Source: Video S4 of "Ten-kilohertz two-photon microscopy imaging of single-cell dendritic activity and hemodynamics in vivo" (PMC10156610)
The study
The authors built a two-photon microscope that scans with acousto-optic deflectors for very fast frames in a small field, combined with a resonant-galvo path for large views. They test it in living mice on dendritic calcium signals and on blood flow in the auditory cortex.

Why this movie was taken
It is one of the blood flow tests. It shows a blood vessel filmed without any injected dye, at 1600 frames per second (about 0.6 ms per frame), slowed for playback to 160 frames per second. The single grey channel is autofluorescence; bright signal is attributed to red blood cells, whose own fluorescence the authors excite with a 920 nm laser (about 40 mW under the objective). The vessel wall and plasma are not labelled. The listed 1600 Hz mode at 250 × 250 pixels has 0.133 µm pixels, so the field is probably about 33 µm wide. No clock or scale bar is visible in the two frames seen. Whether this mouse was awake or anaesthetised, and its genotype, are not clearly stated for this movie.

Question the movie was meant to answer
Can individual red blood cells be followed without labelling at this frame rate, and if so, how do they move?

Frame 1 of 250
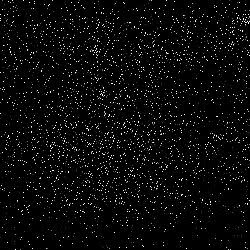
Red blood cells are being carried through a vessel in the auditory cortex of a living mouse, delivering oxygen to the neurons around it. Mouse red cells are flexible discs about 6 µm across, packed with haemoglobin and without nucleus or mitochondria, so their weak emission probably comes from haemoglobin or related haem products. Plasma and endothelium are unlabelled and should contribute little.

Pressure from the heart drives the flow. In other cortical work, red cells squeeze through capillaries in single file at roughly 1 mm/s or less, and travel several times faster in arterioles, fastest near the axis. At 0.6 ms per frame, a cell at 1 mm/s would advance about 0.6 µm, so it could be followed across this field. The full 156 ms spans only about one or two mouse heartbeats.

In this first frame the red cells cannot be told apart. The bright points are each about one pixel, far smaller than a cell, which should span about a fifth of the field; they are probably single photon detections. Photons are denser through the middle and upper field and sparse at the lower edge, perhaps reflecting where blood lies, though uneven illumination or collection could do the same. One frame cannot reveal flow direction, speed or vessel type.

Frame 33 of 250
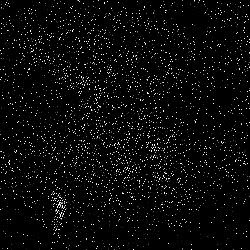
Blood cells, most likely red cells, are now carried upward through the vessel. They appear as dense groups of photons mostly 1.5 to 2 µm across, smaller than the full disc expected at the start. About 13 ms earlier, four groups lay in a file. Taken with the frame before, they form two trains that move up and slightly left, each with positions 5 to 6 µm apart both within and between frames. Another train about 5 ms ago did the same. The simplest reading is that each displayed frame catches a moving cell twice, so the file was two cells, not four.

On that reading a cell covers 10 to 11 µm per frame, near 16 to 18 mm/s at the stated frame time, which explains why the file was gone within about 3 ms. Such speed, and cells using different paths, point to a vessel wider than a single-file capillary.

The clearest group now, low and to the left, is about 5 to 6 µm long and 2 µm wide. It may be a disc seen edge-on, or two nearly touching images of one slower cell.

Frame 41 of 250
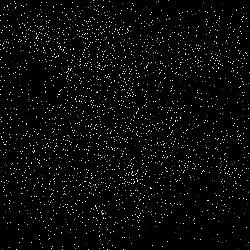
Red cells run upward in separate lanes, and one then seems to turn left. About 3 ms before this frame, two pairs of groups ran side by side, roughly 13 µm apart, which suggests a lumen wider than a capillary, though two branches would also fit. One frame later the left pair has advanced about 9 µm, twice its own 4.5 µm spacing, so its four positions make one evenly spaced train. This strengthens the earlier reading that a pair is one cell caught twice in a frame. Next, a flattened group near the upper left lies about where that cell would continue, so its path probably bends left.

The step corresponds to about 14 mm/s at the stated frame time, plausible for a cortical arteriole. The elongated left-hand group of the last note rose by only about 3 µm between images, so that cell was probably slowed nearer the wall.

A later cell, seen one frame ago, has already vanished before reaching the upper edge, so it probably left the focal plane or tilted.

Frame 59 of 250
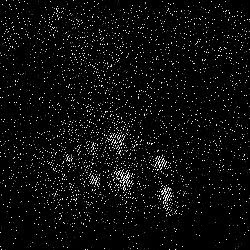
Several red cells are crossing the plane together, spread over about 13 µm. The groups fall into four upright pairs, 4.3 to 5.3 µm apart; taken as one cell caught twice, each pair makes this about four cells rather than eight. Because cells now lie between the outer two, one wide lumen is more likely than two separate capillaries.

Over these 11 ms, several cells can be followed upward. One keeps nearly even steps of 4 to 5 µm between images through three frames, leaning left as it rises. In the file of four about 6 ms ago, the two leading groups continue a train from the frame before.

That same moment shows a second direction: near the upper right, a cell enters from the side and steps leftward by 3 to 4 µm between images. This suggests another stream meeting or crossing the main one.

Such sparse signals are puzzling for normally packed blood, so dim cells may fill the dark gaps.

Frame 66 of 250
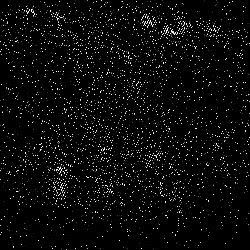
Two streams of red cells now show clearly. The main stream rises from the last cluster and bends toward the upper left, while a second runs leftward along the upper right; both head for the upper edge.

The outer right pair of the cluster reappears one frame later about 8 µm further up, twice its spacing, and other pairs repeat this. One cell can be followed around the bend, its images staying nearly 4 µm apart as they swing from upright to flat. At the upper right, the leading cell makes four even steps of about 3 µm to reach its present place, and a second cell runs beside it.

Pairs always line up along their own path, with a spacing equal to half the step per frame in both streams. Disc rims or queued neighbours have no reason to do that, so each pair is almost certainly one cell caught twice. At the stated frame time the main cells move near 12 to 13 mm/s and the side stream near 10. If a displayed frame adds two full scans, these values halve.

Meeting streams would suggest a venule, where such speed is less expected; overlap in depth is also possible.

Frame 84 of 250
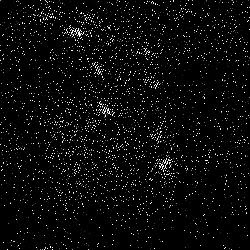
Red cells stream upward through one wide lumen and turn toward the upper left. In this frame the bright groups form two roughly parallel files, 7 to 8 µm apart, which rise and lean left. Two cells of the left file can be matched with the frame before: the lower rises in steps of about 5 µm between images, and the leader swings from upright to nearly flat while its steps stay near 4 µm. The flat leader is therefore a cell rounding the bend.

Earlier in these 11 ms, mostly lone cells crossed. Two were followed for three and four frames, the second from low in the field nearly to its upper edge, at about 8 µm per frame (13 mm/s at the stated time). A left-hand cell moved more slowly, near 2.7 µm between images, as drag near the wall would cause.

The bursts come far too quickly for a heartbeat to set their rhythm. The bright cells may be a minority among dimmer ones, perhaps young or favourably tilted.

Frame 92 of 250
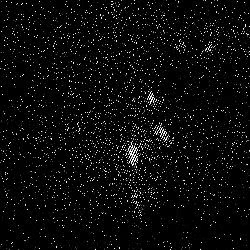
Red cells arrive in another burst and now move faster than before. A cell low in the right-hand path one frame ago has risen about 10 µm, its images 5 to 6 µm apart, near 16 mm/s at the stated frame time. A brighter group with a fainter one behind it, one cell-width nearer the middle, is probably a second cell caught twice. One step back would have put it at or below the poorly lit lower edge, so it most likely just entered.

Part of the last burst had vanished one frame later. Two central cells can still be recognised further along the bend, but the right-hand ones are lost before reaching an edge, probably through focus or tilt. Few clear cells followed for about 3 ms.

Near the upper right, one cell has entered from the side and stepped left by about 4 µm between images while the central cells rise. This supports a second stream converging on the bend or overlapping it in depth, rather than one bend alone.

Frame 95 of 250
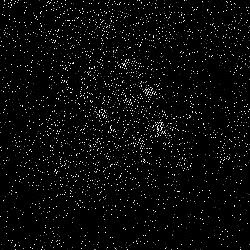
Red cells move up the vessel as a loose convoy, and the faster flow of the last note persists. On the right, the images of one cell carry on from the last frame into this one at even steps of 5 to 6 µm, and a neighbouring cell does nearly the same. Because a frame catches each cell twice, that is about 11 µm per frame, near 17 mm/s at the stated time.

Two lanes advancing at similar rates fit one lumen with a blunted velocity profile, as measured in cortical vessels elsewhere (PMC9191662). A third cell, further left, may be moving in the same way, but its match is less sure.

The images dim from one to the next, so cells probably tilt or cross the focal plane as they advance. The side stream near the upper right has no clear cell in this frame; its cells come and go like those of the main stream, so a brief gap does not show that it has stopped.

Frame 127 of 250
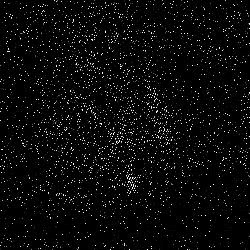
Red cells keep streaming up and left in small, uneven groups, still at the faster pace. Two pairs passed about 17 and 7 ms ago; read as one cell caught twice, the first has images 5.7 µm apart, and the next frame continues it upward with wider steps toward the upper left. Other cells in this interval show 5 to 6.5 µm between images, against about 4 to 4.5 µm during the slower flow before the last convoy. Nothing suggests that flow has stopped or changed path.

Now a compact group lies low in the central path, while a fainter streak to its right leans up and left with the flow. Faint groups on the left widen the occupied paths to about 10 µm.

The side stream has not gone: about 12 ms ago two groups about 5 µm apart lay almost level near the upper right, like one of its cells caught twice, and lone groups followed there. Their motion cannot be read from a single frame each.

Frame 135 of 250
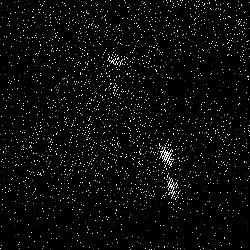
Red cells keep passing in short groups, and a bright cell has just entered on the right-hand path. Its two images, about 4.2 µm apart, are equally bright and lean up and left with the flow. One step further back would place it at the poorly lit lower edge, so it need not have risen into focus.

Near the middle, another cell moves up in even steps of 3.8 µm between images, from a single group in the last frame to the pair seen here, near 12 mm/s at the stated frame time. About 2 ms ago a central cell took steps of nearly 6 µm, so cells in this interval differ in speed, or the flow is easing from its faster spell.

Both pairs keep the rule that spacing within a frame equals the step to the next image. About 2 ms ago groups also appeared near the upper right, off the main lanes, as a side stream would produce, but their motion could not be read.

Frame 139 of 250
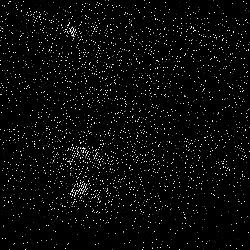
Red cells keep streaming up and left, and the bright right-hand cell of the last note can be followed for two more frames. Its images step 4.2, 3.9 and 3.2 µm, then probably 5.3 µm, about 8 µm per frame or near 12 to 13 mm/s at the stated time. It leans further left as it rises, as the bend requires, and then fades, probably through tilt or focus.

A central cell that seemed to advance only 5 µm made one image step, not a whole frame's movement, so it was not slower; it was moving near 10 µm per frame. A cell further up has likewise taken one step of about 5 µm up and left in the last frame.

A fresh, broader pair now lies low on the left, its images about 5 µm apart and about 12 µm from the right-hand path at the same level. That again points to one wide lumen. No separate leftward cell stands out near the upper right during these few frames.

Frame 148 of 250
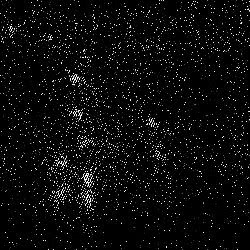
Red cells enter in a dense new burst after a short lull. Before it, the broad left-hand cell of the last note can be followed through three frames to the upper left edge, its image steps lengthening from about 4 to nearly 6 µm as its path turns left. Two cells are also matched into this frame: one rises along the left in steps of 4 to 4.7 µm, and another swings from upright to nearly flat with steps of about 4 to 5 µm. The bend is therefore followed by several separate cells.

The side stream is plain as well. Near the upper right, a cell entered from the edge and stepped left three times by 4 to 4.6 µm, and was lost near the bend. Two streams thus converge at the upper edge, or overlap within the depth of focus.

The bright groups low in the field would have been at the poorly lit lower edge a frame ago, so they need not have risen into focus. The evenly spaced groups ahead of them are images of moving cells, not necessarily a queue.

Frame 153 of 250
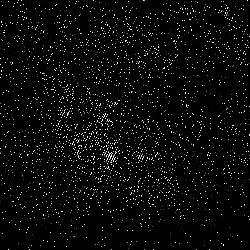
Red cells from the dense burst continue up and left, then a looser group with a different look follows. The right-hand cell can be followed across most of the field in three frames, its image steps growing from 4.4 to 5.6 µm, so it probably speeds up slightly as the lumen narrows, although drifting into a faster layer would look the same. A streak behind it, along the right border, resolves into two images only 3 µm apart, as expected of a slower cell near the wall.

The followers appear as broad, dim patches up to about 5 µm across. They may be cells turned face-on, or defocused or overlapping cells. Tentative matches give 4 to 5 µm between images, about 8 to 10 µm per frame, so they do not mark a slowdown.

Near the upper right, one cell has entered from the edge and stepped left twice by 3.4 to 4 µm, keeping the side stream in view.

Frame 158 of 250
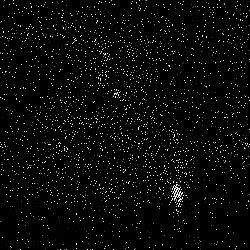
Red cells keep moving up and slightly left. A left-hand cell can be followed through three frames with image steps of about 4 µm, nearly 8 µm per frame or 12 to 13 mm/s at the stated time. It stays nearly upright until it is lost, so any bend there begins further up. A central cell first steps about 5 to 5.5 µm between images, which would make it faster, as expected nearer mid-stream, but its next position is uncertain.

The elongated central group seen on the way, nearly 5 µm long, is probably two overlapping images or cells, though one disc tumbling out of focus remains possible. The broad, dim patches of the last note were mostly gone within one frame.

Now another bright cell appears low in the field, about 7 µm or more to the right of the central path, so successive cells use different lanes of one wide lumen. No clear side-stream cell appears in these few frames.

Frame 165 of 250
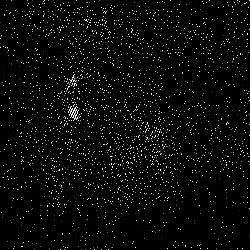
Red cells keep streaming up and slightly left, and cells in three lanes can be followed over two or three frames. The left-hand cell entered near the lower edge and takes nearly even steps of 4 to 4.8 µm between images into this frame. A central cell keeps steps of 4.1 to 4.5 µm over three frames. Both cover about 8 µm per frame, near 13 mm/s at the stated time, so the flow profile between these lanes looks blunted. An earlier cell crossed the upper half of the field faster, with steps of up to 6 µm.

The bright right-hand cell of the last note stepped about 5 µm between images, so it was at least as fast as the others rather than slower.

The left-hand cell dims between its two images in this frame, although they are the same cell. Brightness therefore changes within a fraction of a frame, as a tilting disc or passage through focus would cause, and cells are easily lost for this reason.

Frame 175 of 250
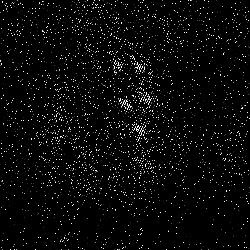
Red cells leave by the upper edge in quick succession, then a new convoy arrives after about 4 ms with few distinct cells. The last cell of the old group can be followed for three frames, in steps of 4 to 5 µm between images, leaning up and left until it exits at the top. A bright group at the lower edge at that moment is a copy of it, because the lowest strip of the picture repeats the upper edge; no cell entered there. Flow out of the field accounts for this loss without any change of focus.

During the lull, even the diffuse glow holds no distinct cell, so bright cells truly come in bursts.

Now five bright groups and a fainter one make three pairs, most simply three cells each caught twice, with images 4 to 5 µm apart. Two of them can be traced to the frame before. Their lanes lie only about 3 µm apart. The even spacing along the longest file comes partly from this doubling, so it is weak evidence for evenly queued cells.

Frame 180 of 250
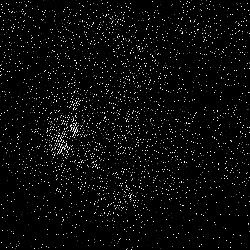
Red cells in the central lanes clear the field, and a slower pair of cells then enters along the left. The last cell of the central file is followed through two frames to the upper edge, with image steps of 3.5 to 5.1 µm, leaning further left as it rises. This again supports a gentle bend. The change in spacing belongs to one cell's path and does not show that neighbours drift apart.

After a brief lull, four tightly packed groups rise on the left. They are most simply two cells in lanes under 2 µm apart, perhaps two discs seen edge-on. Both keep image steps of about 3 to 3.5 µm into this frame, covering 6 to 7 µm per frame, near 10 to 11 mm/s at the stated time.

Earlier left-hand cells covered about 8 µm per frame, so drag near the wall may not be the whole cause; flow may also have slowed. Their leading images are already dimming.

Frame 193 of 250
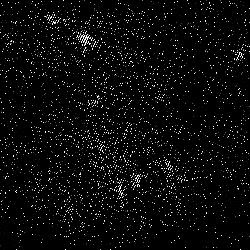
Red cells keep crossing in separate short bursts while the side stream runs beside them. Most of the left-hand cluster disappears within about 1.2 ms. Cells then pass in a right-central lane, the left lane and a right lane, with images mostly 4 to 5 µm apart. The right-hand cell is followed over three frames, covering about 12 µm in three image steps and reappearing nearly flat further up and left. The bright group now near the upper left is another cell, traced from the frame before as it rounds the bend.

Near the upper right, about 4 ms ago, one cell entered from the edge and made several leftward steps of about 2 to 3 µm with no upward approach. This is a second stream, slower than the main one. It joins the main flow or overlaps it within the depth of focus.

The current burst spans about 13 µm across the low field, and a fresh group at the far right edge probably begins another leftward run.

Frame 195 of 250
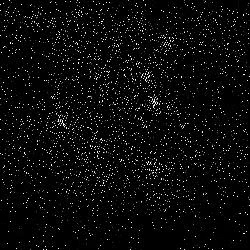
Red cells rise through the main lanes while the side stream carries another cell leftward near the upper right. The far-right group of the last note takes three even steps of about 3.2 µm, covering 6.5 µm per frame, near 10 mm/s at the stated time. Pairs and single groups fall on one evenly spaced train, so the match is no longer ambiguous. Because both streams are in focus together and head for the same upper region, a confluence, as in venules, fits well; an overlapping vessel at nearly the same depth is not excluded.

A right-central cell is followed through two frames in image steps of about 2.5 to 3.5 µm, nearly as slow as the side stream. A left-hand cell takes even steps of about 3.9 µm, near 12 mm/s. Lanes therefore differ in speed at the same moment, perhaps through distance from the wall or depth. The neighbouring central cell rises once and is lost in mid-field, probably out of focus.

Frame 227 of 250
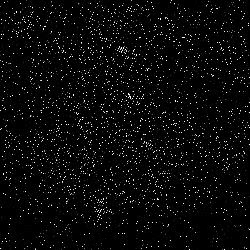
Red cells cross in short, uneven groups, and flow in the main lanes has become faster again. Several cells in this interval show image steps of 5 to 6.5 µm, about 11 to 12 µm per frame or near 18 mm/s at the stated time, against about 8 µm per frame some 20 ms before. This matches the spell of faster flow in the middle of the movie, so speed appears to rise and fall slowly.

The side stream is active too. About 3 ms into the interval, one cell enters from the right edge and steps left by about 3 to 4 µm between images over three frames, ending as the two level groups near the upper right. Two more passages follow within the next 7 ms.

A broad central patch is nearly disc-sized, probably a face-on cell or two overlapping ones. After a nearly empty moment, three faint groups form a file leaning up and left, 6 to 7 µm apart. At the present speed, two of them could be one cell caught twice.

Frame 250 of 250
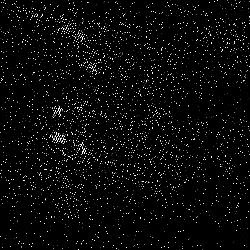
Red cells finish the movie in a dense convoy on the left, after about 12 ms of smaller groups. One left-hand cell is matched from the frame before, with even image steps near 4 µm, about 8 µm per frame or 12 mm/s at the stated time. Early in this interval, cells a little nearer the middle took steps of about 5.5 to 6 µm, so flow has probably slowed again, though the lanes differ. The uppermost groups form a curved path, nearly upright at its tail and flatter toward the upper left, consistent with the bend.

Isolated cells crossed the low field about 15 µm apart within 2.5 ms, widening the occupied lumen slightly. Near the upper right, a cell stepped leftward about 3 ms into the interval, so the side stream persisted to near the end.

Slow spells and faster ones have now alternated about twice, at a spacing of roughly 115 frames. A heartbeat is the likely cause, although two cycles cannot prove it.

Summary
Pressure-driven flow carries blood cells, most likely red cells, through a wide cortical vessel whose haemoglobin supplies the tissue with oxygen. Bright cells cross in short, uneven bursts and are confined to a sharply bounded lumen, about 17 µm wide low in the field and narrowing to about 14 µm higher up. The main stream rises and bends toward the upper left; its direction is readable from frames 11 to 12 and clear by frame 37. A second, slower stream enters from the upper right and runs leftward toward the same region, repeatedly throughout the movie (for example frames 49 to 50, 64 to 66, 145 to 147, 193 to 195 and 198 to 200). The two therefore converge or overlap in depth. Flow never stops or reverses, but its speed rises and falls by roughly 15%: fast near frames 1 to 20, 90 to 125 and 205 to 240, slow near 50 to 80 and 165 to 185.

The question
Yes, individual cells can be followed without dye, usually for one to three frames and in some cases across most of the field (frames 76 to 79, 139 to 142 and 148 to 150). Cells usually appear as pairs. The pair spacing equals half the step per frame, in every lane and in both streams, so each displayed frame almost certainly catches a moving cell twice. In a narrower companion movie, apparently of the same vessel, cells appear singly. Main-stream cells move about 8 to 11 µm per displayed frame, somewhat faster in mid-lumen than at the edges; the side stream moves about 6 to 8 µm. At the stated 0.6 ms per frame the main flow is about 13 to 18 mm/s. If each displayed frame adds two full scans, it is about 6.5 to 9 mm/s. The companion movie, if its lines were scanned equally fast, gives about 9 mm/s and favours the lower range. All values rest on the assumed 33 µm field. Most cells are lost by leaving the field, tilting or losing focus.

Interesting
Speed rises and falls with a period near 115 frames. That is 72 ms at the stated frame time, fast for a mouse heart, but about 144 ms, near seven beats per second, if each frame spans two scans. Confidence in the variation is moderate, in the cardiac cause low to moderate, with only two cycles. Recording an electrocardiogram with a longer movie would test it. In awake mice, arterioles stay pulsatile while venules are damped; under anaesthesia both pulsate (PMC9191662), so pulsation alone cannot name this vessel.

The bright cells are sparse, perhaps one or two per frame, and the brightest are only about 1.5 µm across, far smaller than a red cell disc. They may be a strongly fluorescent subset of red cells, such as young ones, or even platelets. Diffuse signal is also higher inside the lumen, which dimmer or out-of-focus cells could cause. Confidence in the sparseness is moderate, in its cause low. Label red cells, reticulocytes and platelets separately and compare brightness.

The second stream is secure; its connection is not. Two streams heading for one exit suggest a venular confluence, while the speed would suit an arteriole; joined arterioles or vessels overlapping in depth remain possible. A plasma-dye depth stack traced to surface arteries and veins would decide.

